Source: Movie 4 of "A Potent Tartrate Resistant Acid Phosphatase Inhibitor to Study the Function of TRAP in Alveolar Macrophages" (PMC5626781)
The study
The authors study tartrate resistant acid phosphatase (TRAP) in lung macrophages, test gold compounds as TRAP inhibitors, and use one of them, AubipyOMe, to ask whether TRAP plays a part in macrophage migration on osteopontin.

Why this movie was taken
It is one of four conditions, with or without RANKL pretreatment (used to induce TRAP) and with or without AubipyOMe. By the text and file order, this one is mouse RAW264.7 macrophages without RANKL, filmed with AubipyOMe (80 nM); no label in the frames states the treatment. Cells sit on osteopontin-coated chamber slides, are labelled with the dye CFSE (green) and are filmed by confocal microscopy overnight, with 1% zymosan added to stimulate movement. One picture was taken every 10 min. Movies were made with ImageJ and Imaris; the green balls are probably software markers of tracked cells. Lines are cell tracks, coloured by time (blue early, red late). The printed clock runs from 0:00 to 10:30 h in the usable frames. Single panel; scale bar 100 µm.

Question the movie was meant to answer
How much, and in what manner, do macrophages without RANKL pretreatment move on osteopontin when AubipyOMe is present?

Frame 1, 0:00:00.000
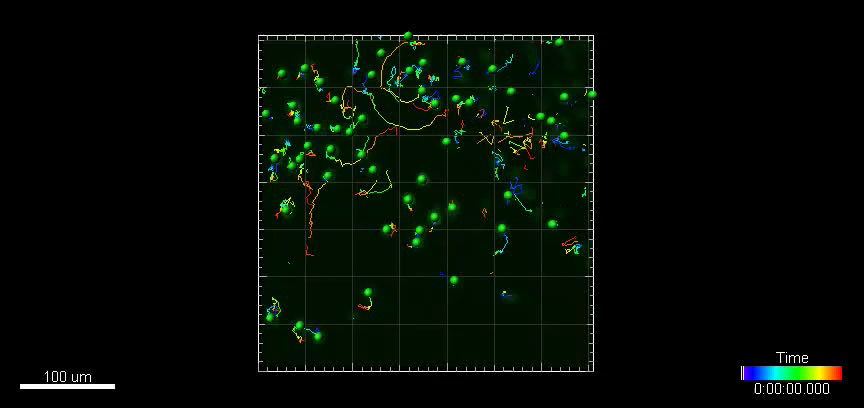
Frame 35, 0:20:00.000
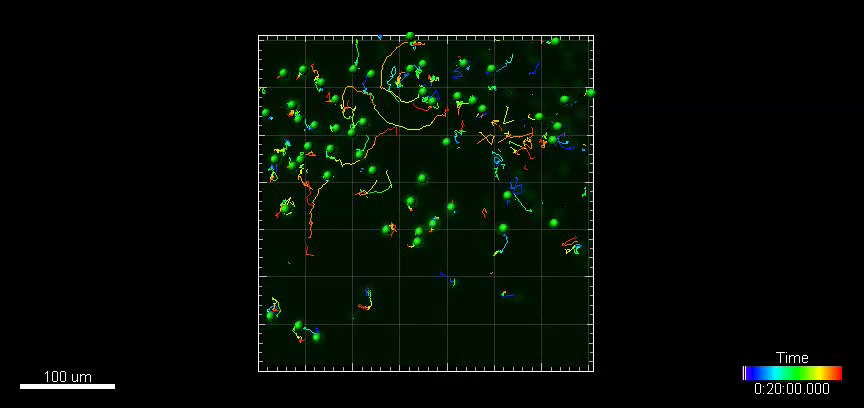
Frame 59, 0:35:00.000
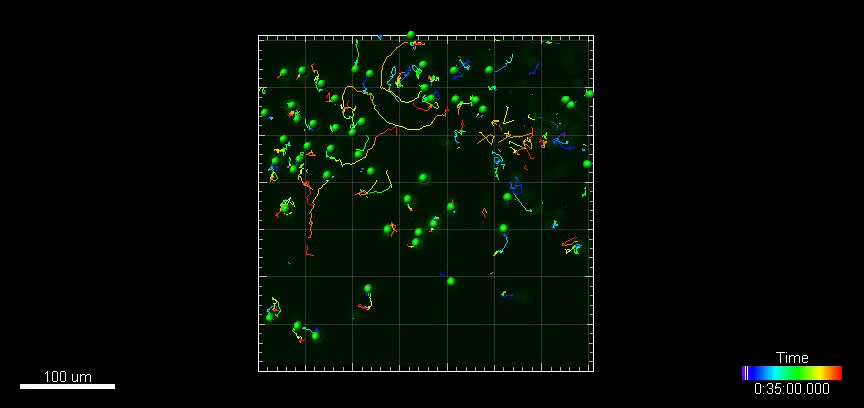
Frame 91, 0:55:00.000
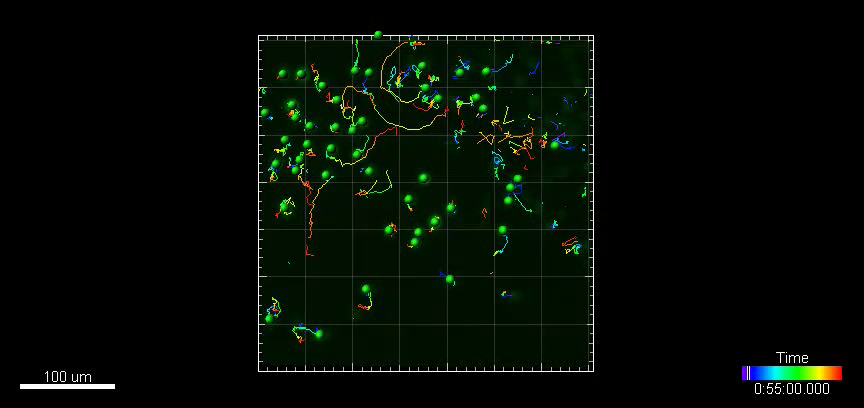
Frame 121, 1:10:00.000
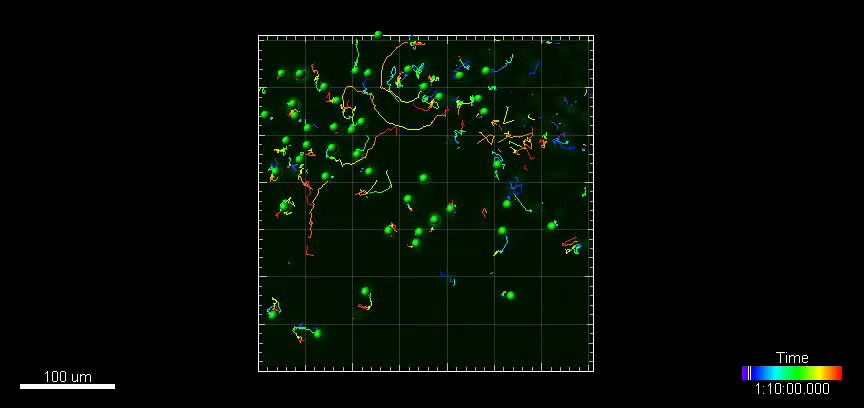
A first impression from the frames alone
The longest runs in separate parts of the field are all timed late, as if motility switched on hours after zymosan. Seen: the overlaid time-coded tracks are mostly compact early on, and the longest smooth paths carry late time codes. The clock cursor at 10:30 is still well short of the end of the time bar. In the usable frames almost every cell moves only a few micrometres per interval. Inference: several macrophages may change from anchored searching to persistent migration late. A slow zymosan programme, gradual remodelling of osteopontin or loss of inhibitor activity could each do this. The paths run in different directions, so uniform stage drift is unlikely. Drifting loosened cells and mislinking between flickering cells remain strong alternatives.

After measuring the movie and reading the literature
The longest macrophage journeys come late, few cells
In this overnight recording the longest cell paths are all coloured late, but only a handful of cells make them, most of that time is never played, and shorter early runs in the companion movies, including the untreated control, speak against a general late switch-on.

Most of these macrophages hardly travel. In the 10.5 h that are played, a typical cell shifts 1.4-2.9 um net in an hour. Yet the overlay carries five journeys of 73-130 um, in colours that mostly belong to hours the file never shows: playback stops two thirds of the way through about 15.75 h. Pieces over 30 um number none before 10.4 h and four after, and this survives a change of mask, though coarser bins soften it to 0, 2 and 6. The observation is right.

What these late paths are cannot be tested in this movie. One departure is just caught: track 123 leaves at about 9.5 h after six hours of shuffling, along the first part of the largest arc. Of 25 cells followed throughout, two have a late first fast hour and one an early one.

Movie 3 runs to 13:15 and offers one clean case. A cell wanders slowly and circles a loop for over nine hours, then crawls at up to 31 um per hour, its dye halo moving with it. The field does not drift. So a real cell can do this; that is one cell, in another condition.

The wider claim, that motility switches on hours after zymosan, is poorly supported. Runs above 15 um per hour begin before 8.5 h in 9 of 66 tracks in Movie 3, 10 of 60 in Movie 1 and 13 of 196 in Movie 2; six of the eight fully followed running cells in Movie 3 had started by 8 h. The control shows no late excess (2 long pieces early, 0 late), though zymosan was present in all conditions. Only the very longest runs cluster late, and with so few, chance is my leading rival. Fading inhibitor fits badly, since a drug-free field rises late and the drug-free control does not. Linking errors explain the orange zigzags and drifting loosened cells remain possible for unseen arcs. Cause is untested.

Figure 7c prints the same overlays and the text says only that the drug left control cells unchanged; I found no remark on timing in the passages read of text or supplement. Switching between local and persistent movement is known in dendritic cells (PMC10110959). What remains is a modest hint: an overnight track picture can mix quiet hours with a few late travellers. The unplayed five hours and a zymosan-free field would decide.

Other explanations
1. Chance timing of rare runs in one field: about 50%; FOR, 5 traced runs only, and early runs in all three companions; AGAINST, 0 v 4 long pieces in the main movie. 2. Linking errors: likely for the orange zigzags (visual); about 15% for arcs A-E; AGAINST, smooth curves with mostly advancing colour and the Movie 3 cell with halo. Cannot be tested after 10:30. 3. Loosened cells drifting: about 15% for A-E; cannot be tested; AGAINST, the Movie 3 runner turns while the field median stays put. 4. Stage drift: excluded in the played window only. 5. Zymosan programme: about 8%; zymosan was used in all conditions by Methods but Movie 1 shows no late excess (2 v 0) and no zymosan-free movie exists. 6. Fading inhibitor: about 5%; drug-free Movie 1 is compact late, drug-free Movie 2 rises late. 7. Effect of the drug: about 8%; Movie 2 rises without it. 8. Time in culture or surface remodelling: open, untested.

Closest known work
Nearest opened: PMC10110959 (passages): dendritic cells on 2D switch among slow-diffusive, slow-persistent and fast-persistent modes. Same: individual cells changing between local and persistent movement. Different: cell type, speeds of about 2-6 um/min against about 0.5 um/min net here, no late onset. PMC12247838 (opened, passages): macrophages persist directionally hours after entering confinement; different trigger; cites about 0.4 um/min in open 2D culture. PMC3653827 (opened, passages): mouse macrophage random migration filmed every 10 min for 17 h, reported as average speed and net translocation in the passages read. PMC4749554: not opened. What is left as new: only the late timing of the longest runs on osteopontin with zymosan, which I did not find in searches 24-28, 30, 31, 37 and which is not established here.

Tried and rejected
Track-pixel histogram by hour: confounded by ball remnants and uneven colour bins. Nearest-neighbour steps: only a slight late rise, jitter-dominated. Colour tracing in Movie 3: broken on pale yellow, so the ball and halo were followed. Halo test in the main movie: weak for track 123, uninformative for 209. General late switch-on: rejected, since most running cells in the companions start early. My first wording, that the pattern repeats in two companions, was narrowed because coarser bins shrink the Movie 3 excess. Movie 1 plays only to 9:10, so it gives no late windows for ball tracking; its late part rests on colour alone.

